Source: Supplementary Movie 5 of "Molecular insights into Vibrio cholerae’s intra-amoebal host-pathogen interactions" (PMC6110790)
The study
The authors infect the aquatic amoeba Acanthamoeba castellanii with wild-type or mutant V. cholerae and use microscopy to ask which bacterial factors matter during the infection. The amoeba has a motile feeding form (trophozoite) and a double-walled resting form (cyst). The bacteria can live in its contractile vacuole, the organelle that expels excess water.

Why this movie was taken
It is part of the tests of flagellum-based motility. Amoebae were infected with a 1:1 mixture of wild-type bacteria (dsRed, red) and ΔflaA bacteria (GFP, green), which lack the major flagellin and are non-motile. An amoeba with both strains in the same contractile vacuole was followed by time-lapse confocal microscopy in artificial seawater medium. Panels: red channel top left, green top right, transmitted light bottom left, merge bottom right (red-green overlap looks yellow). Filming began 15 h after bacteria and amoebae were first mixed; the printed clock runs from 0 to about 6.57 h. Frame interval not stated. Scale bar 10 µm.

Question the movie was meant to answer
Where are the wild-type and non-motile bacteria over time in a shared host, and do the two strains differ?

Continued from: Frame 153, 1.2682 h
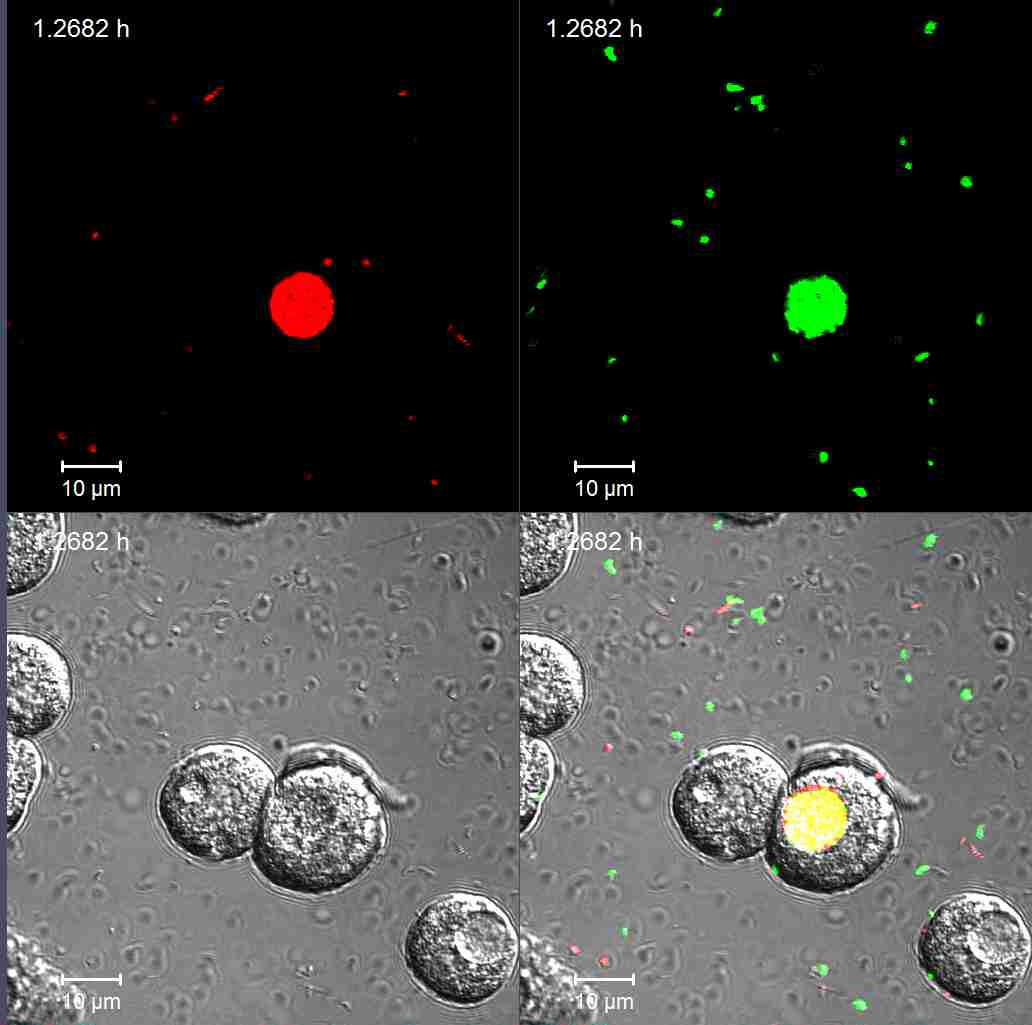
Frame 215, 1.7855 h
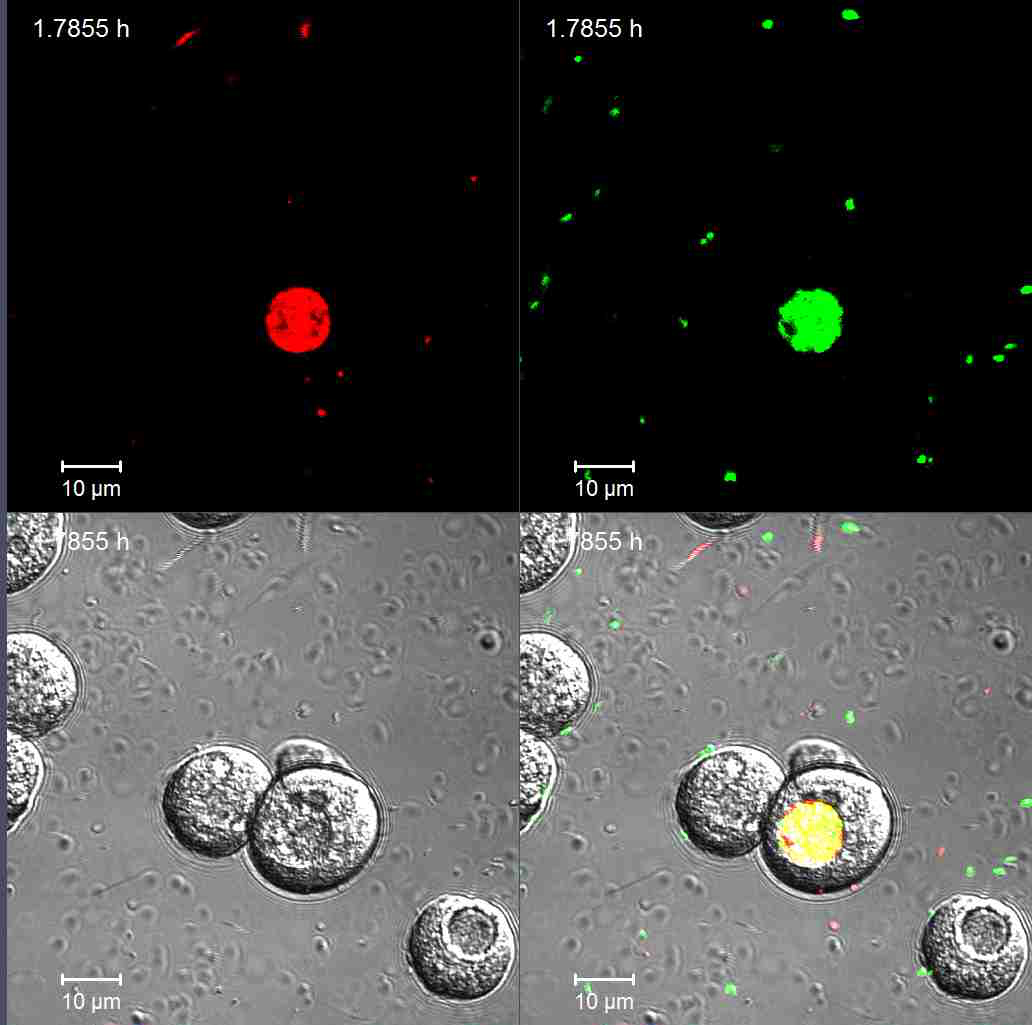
The host stays rounded, but its bacterial vacuole becomes less uniform inside. A ΔflaA-poor pocket starts as a pinhole on the side toward the round neighbour, reaches about 2 to 3 µm within 15 minutes and stays there, outlasting the earlier gaps. dsRed wild type dims in patches, and the patches in the two strains only partly match. The bacteria may be clumping into patches richer in one strain, with slower mixing; bleaching or lower saturation could also reveal patchiness already present. Patchiness does not rule out swimming: in a wild-type-only vacuole filmed in the same study, the contents are patchy yet rearrange within two seconds, while ΔflaA contents hardly move. The vacuole remains about 11 µm wide and releases no visible burst of bacteria; a small dsRed knob forms at its edge and goes, as earlier vesicles did.

A separate clear vacuole with neither marker forms beside it, grows to about 3 µm, then becomes irregular. It is probably a fluid-filled vacuole, perhaps doing some of the water handling, and it shows the host's membranes are still active.

No double wall is visible. The small trophozoite keeps changing shape against the host without breaching it.

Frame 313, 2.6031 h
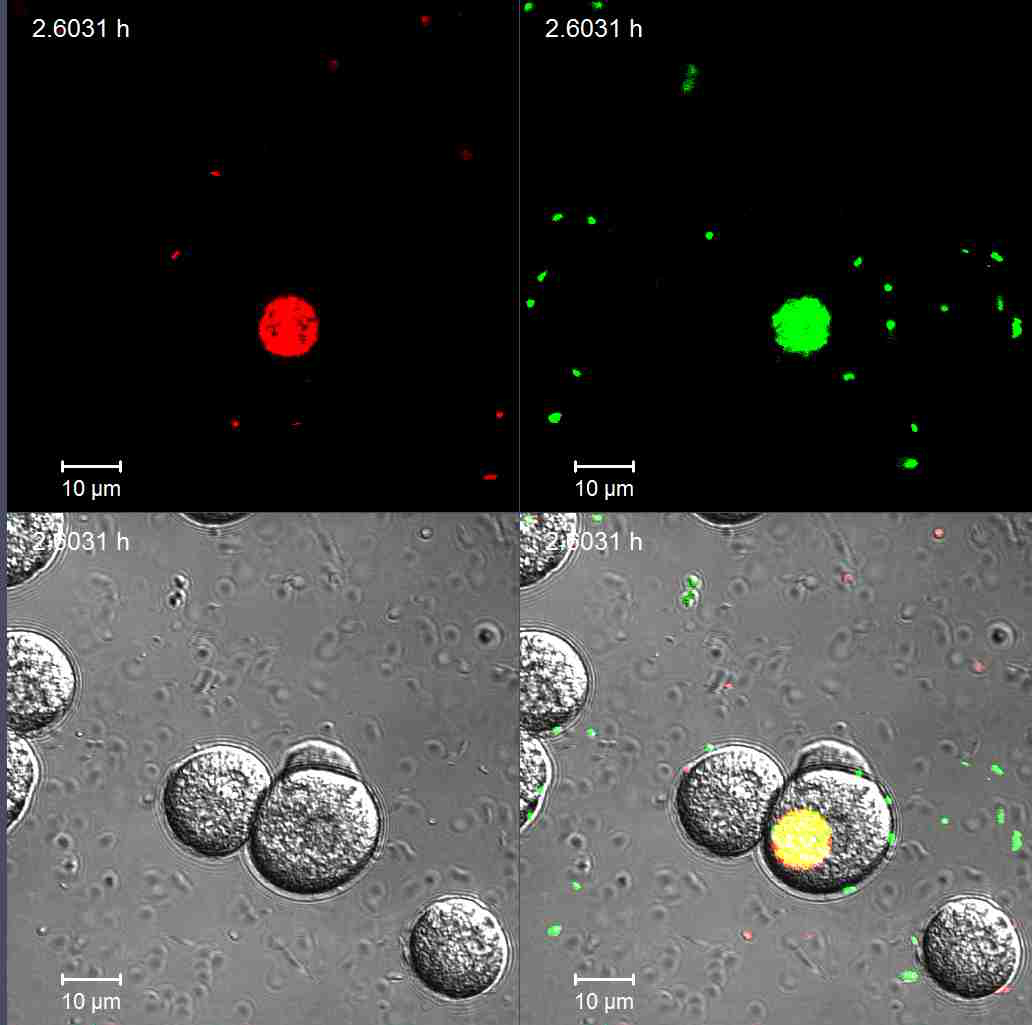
The rounded host settles into a quiet state and keeps its bacteria: no wall layers are visible yet, and neither strain floods the cytoplasm over 49 minutes. The ΔflaA-poor pocket vanishes seven to nine minutes into this stretch and does not return, so my earlier reading of it as lasting was premature. Over the same few minutes both strains' outlines narrow by more than half a micrometre, so the vacuole may have turned or shifted through the focal plane rather than remixed. It then narrows slowly to about 10 µm, a decrease too small to interpret firmly, and lies about 2 µm nearer the neighbouring round cell. Small dsRed gaps remain, but both strains still occupy essentially the same vacuole.

The round amoeba below loses a bacteria-free vacuole about 9 µm wide: it shrinks, is replaced by smaller vacuoles, then disappears by 2.34 h, while the cell narrows by about 1 to 2 µm. The amoeba probably expels water, as encysting Acanthamoeba does, though some vacuoles may have left focus. The infected host's large vacuole, by contrast, does not empty.

At least two ΔflaA cells stay fixed on the host's rim for over 30 minutes, strengthening the evidence that attachment does not require flagella.

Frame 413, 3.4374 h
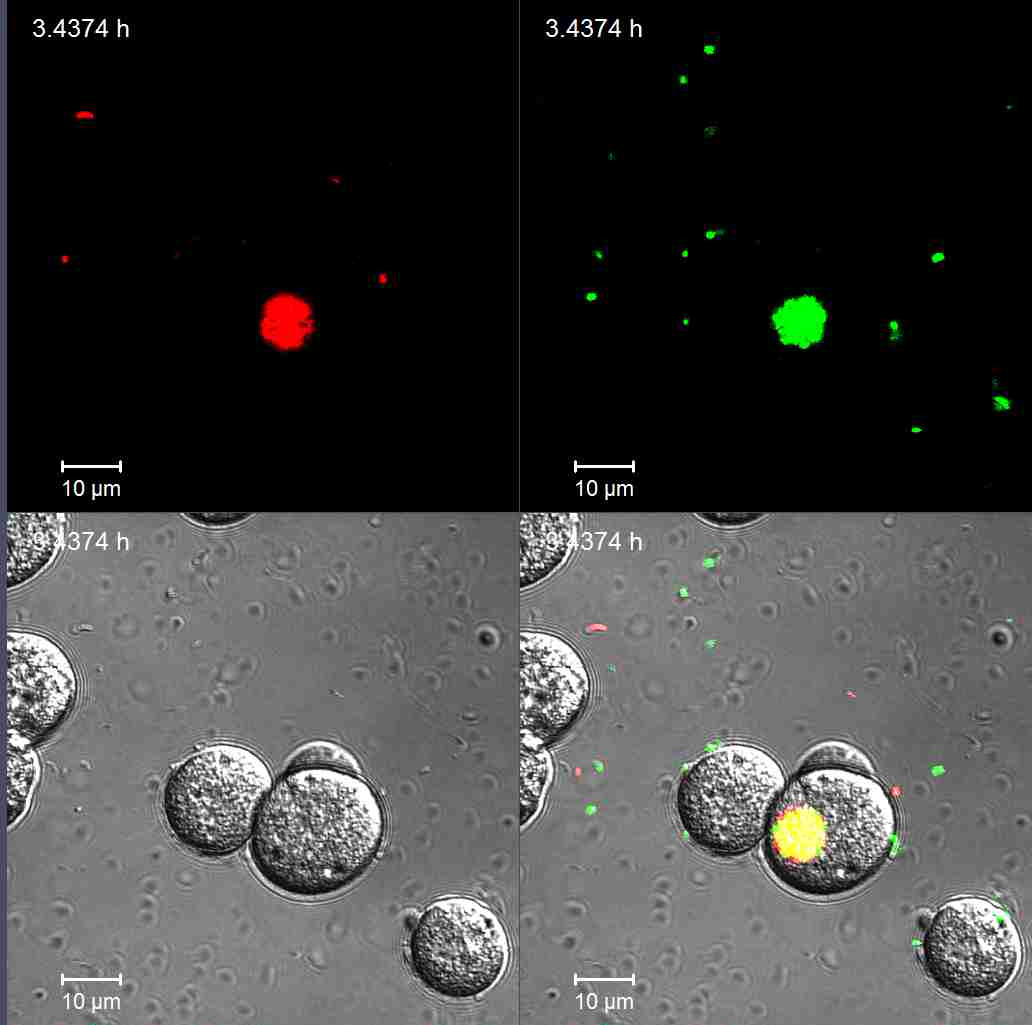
The rounded host stays quiescent, but its bacterial vacuole seems to be compacting slowly. It is now about 9 µm across, continuing the fall from 11 to 10 µm, while the host stays near 22 µm. There is no sudden emptying and no bacteria in the cytoplasm, so gradual water loss that packs the bacteria tighter is more likely than expulsion; a shift in focal plane could also contribute. The outline becomes more lobed, as expected if membrane settles around packed bacteria. dsRed wild type is patchily richer at the edge facing the neighbour, but both strains still share the interior. The host shows no clear double wall, only a few new refractile granules.

A trophozoite crosses the round amoebae nearby and leaves within about half an hour. It carries several small compartments, some mixed and some dominated by one strain, so encystment-like rounding is not universal.

One ΔflaA cell stays on the host's rim throughout, while others leave, so flagellum-independent attachment is often temporary.

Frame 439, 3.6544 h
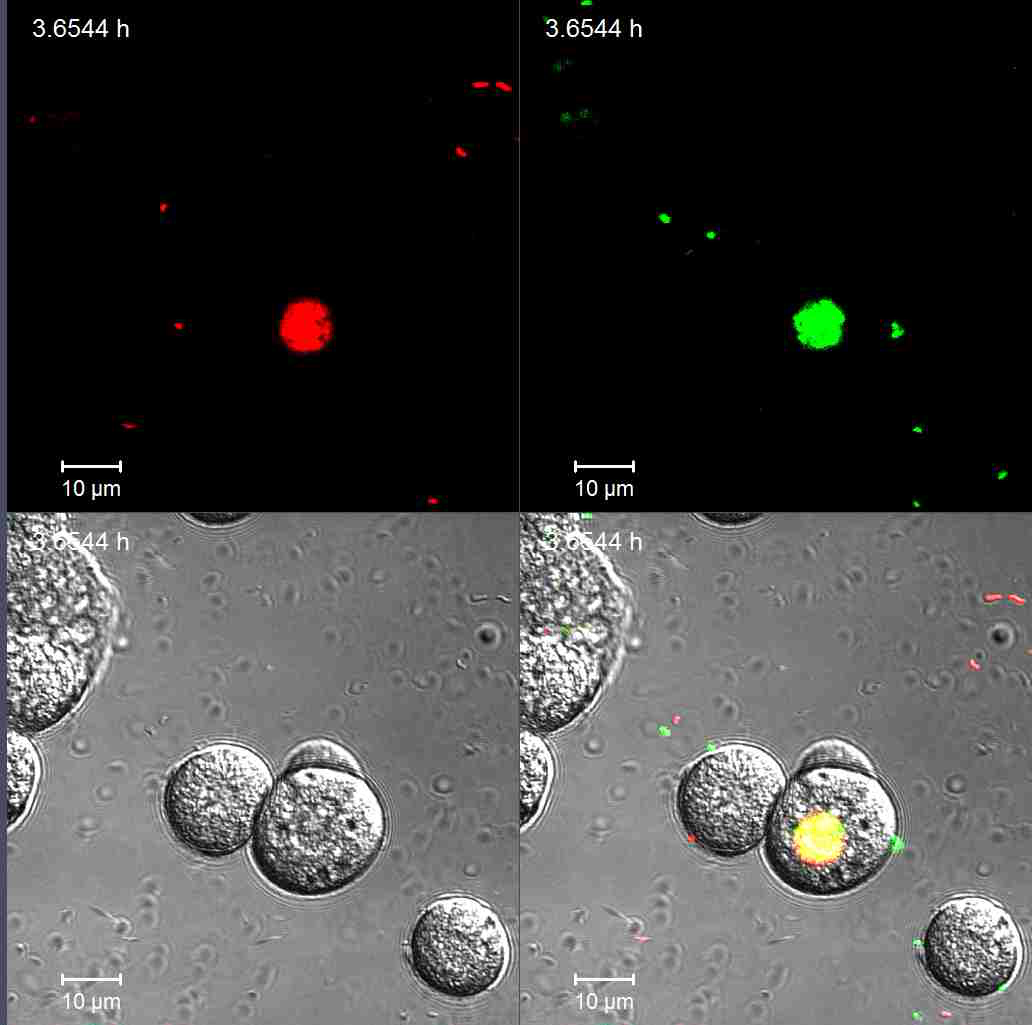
The rounded host is still actively moving its contents: its bacterial vacuole travels about 3 µm from the side facing the neighbouring round cell toward the cell centre, while the host outline stays put. Most of this shift comes in the last few minutes, so cytoplasmic movement probably carries the vacuole. It stays near 9 µm, holds both strains and releases no bacteria into the cytoplasm, so the compaction suggested earlier does not measurably continue. Several small clear vacuoles without either marker appear around it, probably fluid vesicles handling water. No double wall is visible yet.

A trophozoite spreads over the round amoebae nearby. It carries numerous small compartments, some mixed and some dominated by one strain, plus a mixed one of 4 to 5 µm. The signals of that compartment fade within five minutes, dsRed first, as it probably leaves focus.

The ΔflaA cell on the host's rim now looks like a small cluster, from division or new arrivals.

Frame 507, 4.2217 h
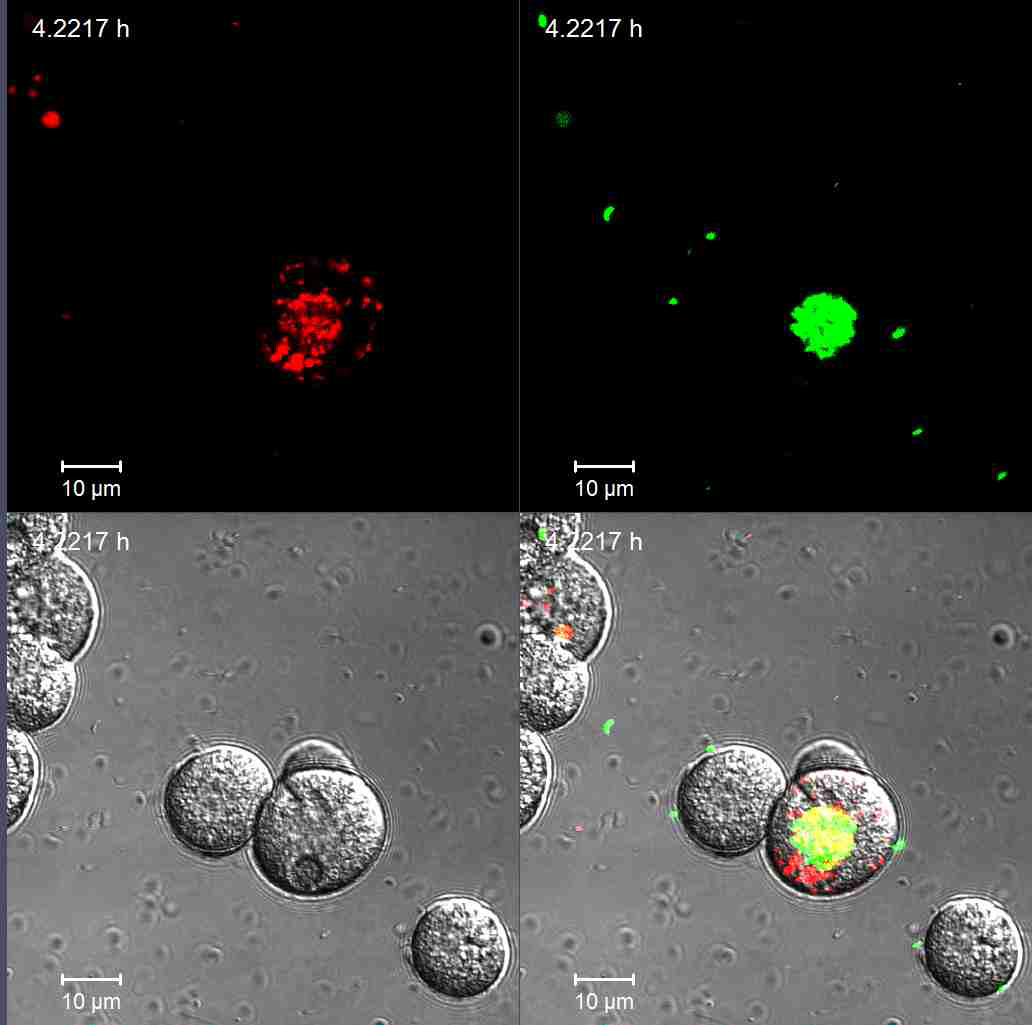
The wild type breaks out of the vacuole into the host's cytoplasm while most ΔflaA stays behind, the first lasting difference between the strains. From 3.65 h the vacuole widens from about 9 to 10 µm by 3.82 h and about 10.5 µm at 3.87 h, and its dsRed becomes a smooth disc, so the earlier compaction was not one-way; probably water enters, and this may strain the membrane. Between 3.87 and 3.89 h dsRed abruptly spills out, first on one side, and reaches the host's periphery within about two minutes. The study calls this vacuole rupture, although the membrane itself is not visible.

By 3.91 h roughly 30% of the host's dsRed signal lies beyond the old vacuole area, against less than 3% for ΔflaA, a few of whose cells briefly appear outside it. ΔflaA remains as a ragged central mass, about 10.5 µm wide by the end, with patchy dsRed among it. Because both strains presumably met the same opening, flagellar swimming best explains the dispersal; cytoplasmic flow alone should have carried both, although ΔflaA already sat in clumps before the rupture. Free swimmers would cross this cell in under a second, so the cytoplasm probably slows them.

The host's outer membrane appears to hold: its outline is unchanged and dsRed stays inside. Clear vacuoles form and rearrange in the cytoplasm, perhaps handling water or reflecting damage. No double wall is visible.

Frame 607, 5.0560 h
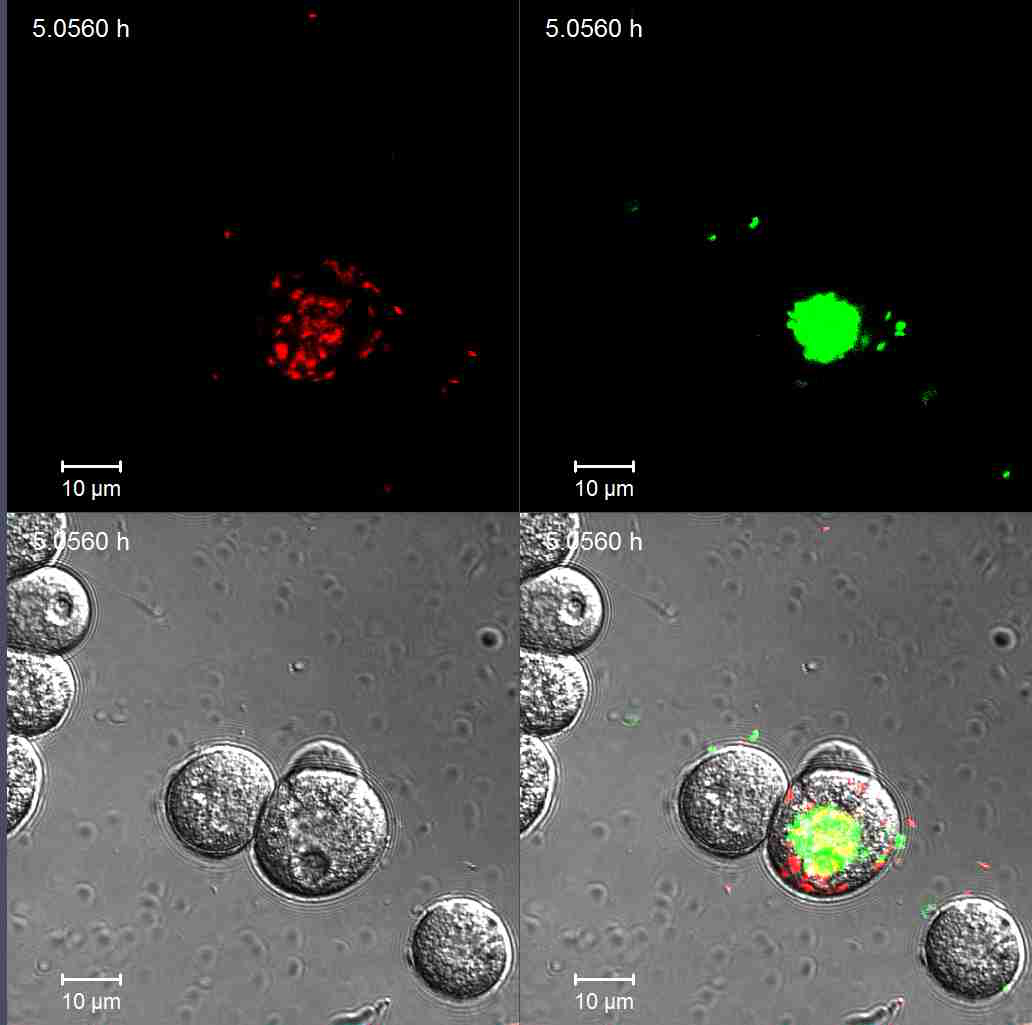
The escape reaches a plateau: dsRed wild type occupies the host's cytoplasm out to its edge, while ΔflaA still sits in the central mass 50 minutes later. This supports a role for motility, because cytoplasmic mixing alone has not scattered the mutant. Inside the host the wild type shows as compact, rearranging spots, whereas some outside leave streaks, so crowded cytoplasm and vacuoles probably slow it.

The ΔflaA mass widens steadily from about 10.5 to 12 µm, its gaps fill, and less dsRed overlaps it. Mutant growth may contribute, along with wild-type departure, but saturation prevents counting. A few ΔflaA spots appear near the host's rim beside the attached cluster; they may lie on its surface or be stragglers from the mass.

The host keeps its outline and releases no burst of bacteria, with no clear double wall. In contrast, a distant rounded amoeba swells a vacuole to about 9 µm, which then shrinks to roughly half that width, probably through water expulsion.

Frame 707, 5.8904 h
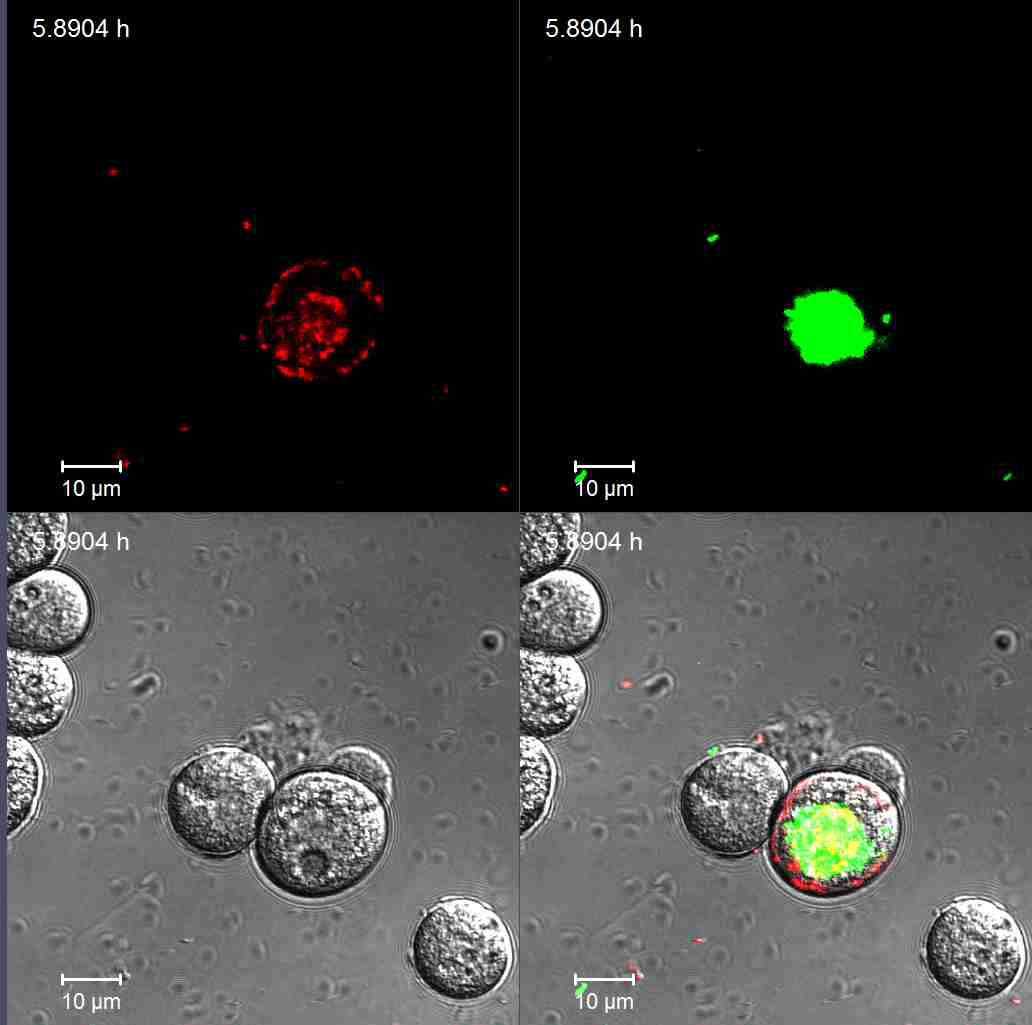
The escaped dsRed wild type gathers at the host's periphery while ΔflaA stays central. Wild-type cells that were scattered now form a thin, broken ring just inside the host's edge. Swimming bacteria are known to accumulate along boundaries, so they may be collecting at the plasma membrane; granular cytoplasm could also crowd them outward, or they could lie beneath a forming wall that is not yet distinct. Many dsRed cells still overlap the ΔflaA mass, so dispersal is incomplete.

The ΔflaA mass widens from about 12 to 13 µm and bulges on one flank, consistent with slow growth or loosening rather than escape. The host keeps its size and its fluid vacuole.

A trophozoite reaches the host by 5.34 h, carrying a mixed compartment of about 3.5 µm in which dsRed is the brighter signal; probably the same cell then creeps around the host. Most of the attached ΔflaA cells disappear after it passes, perhaps dislodged or eaten. The small capping amoeba also shifts sideways, but the host is not breached.

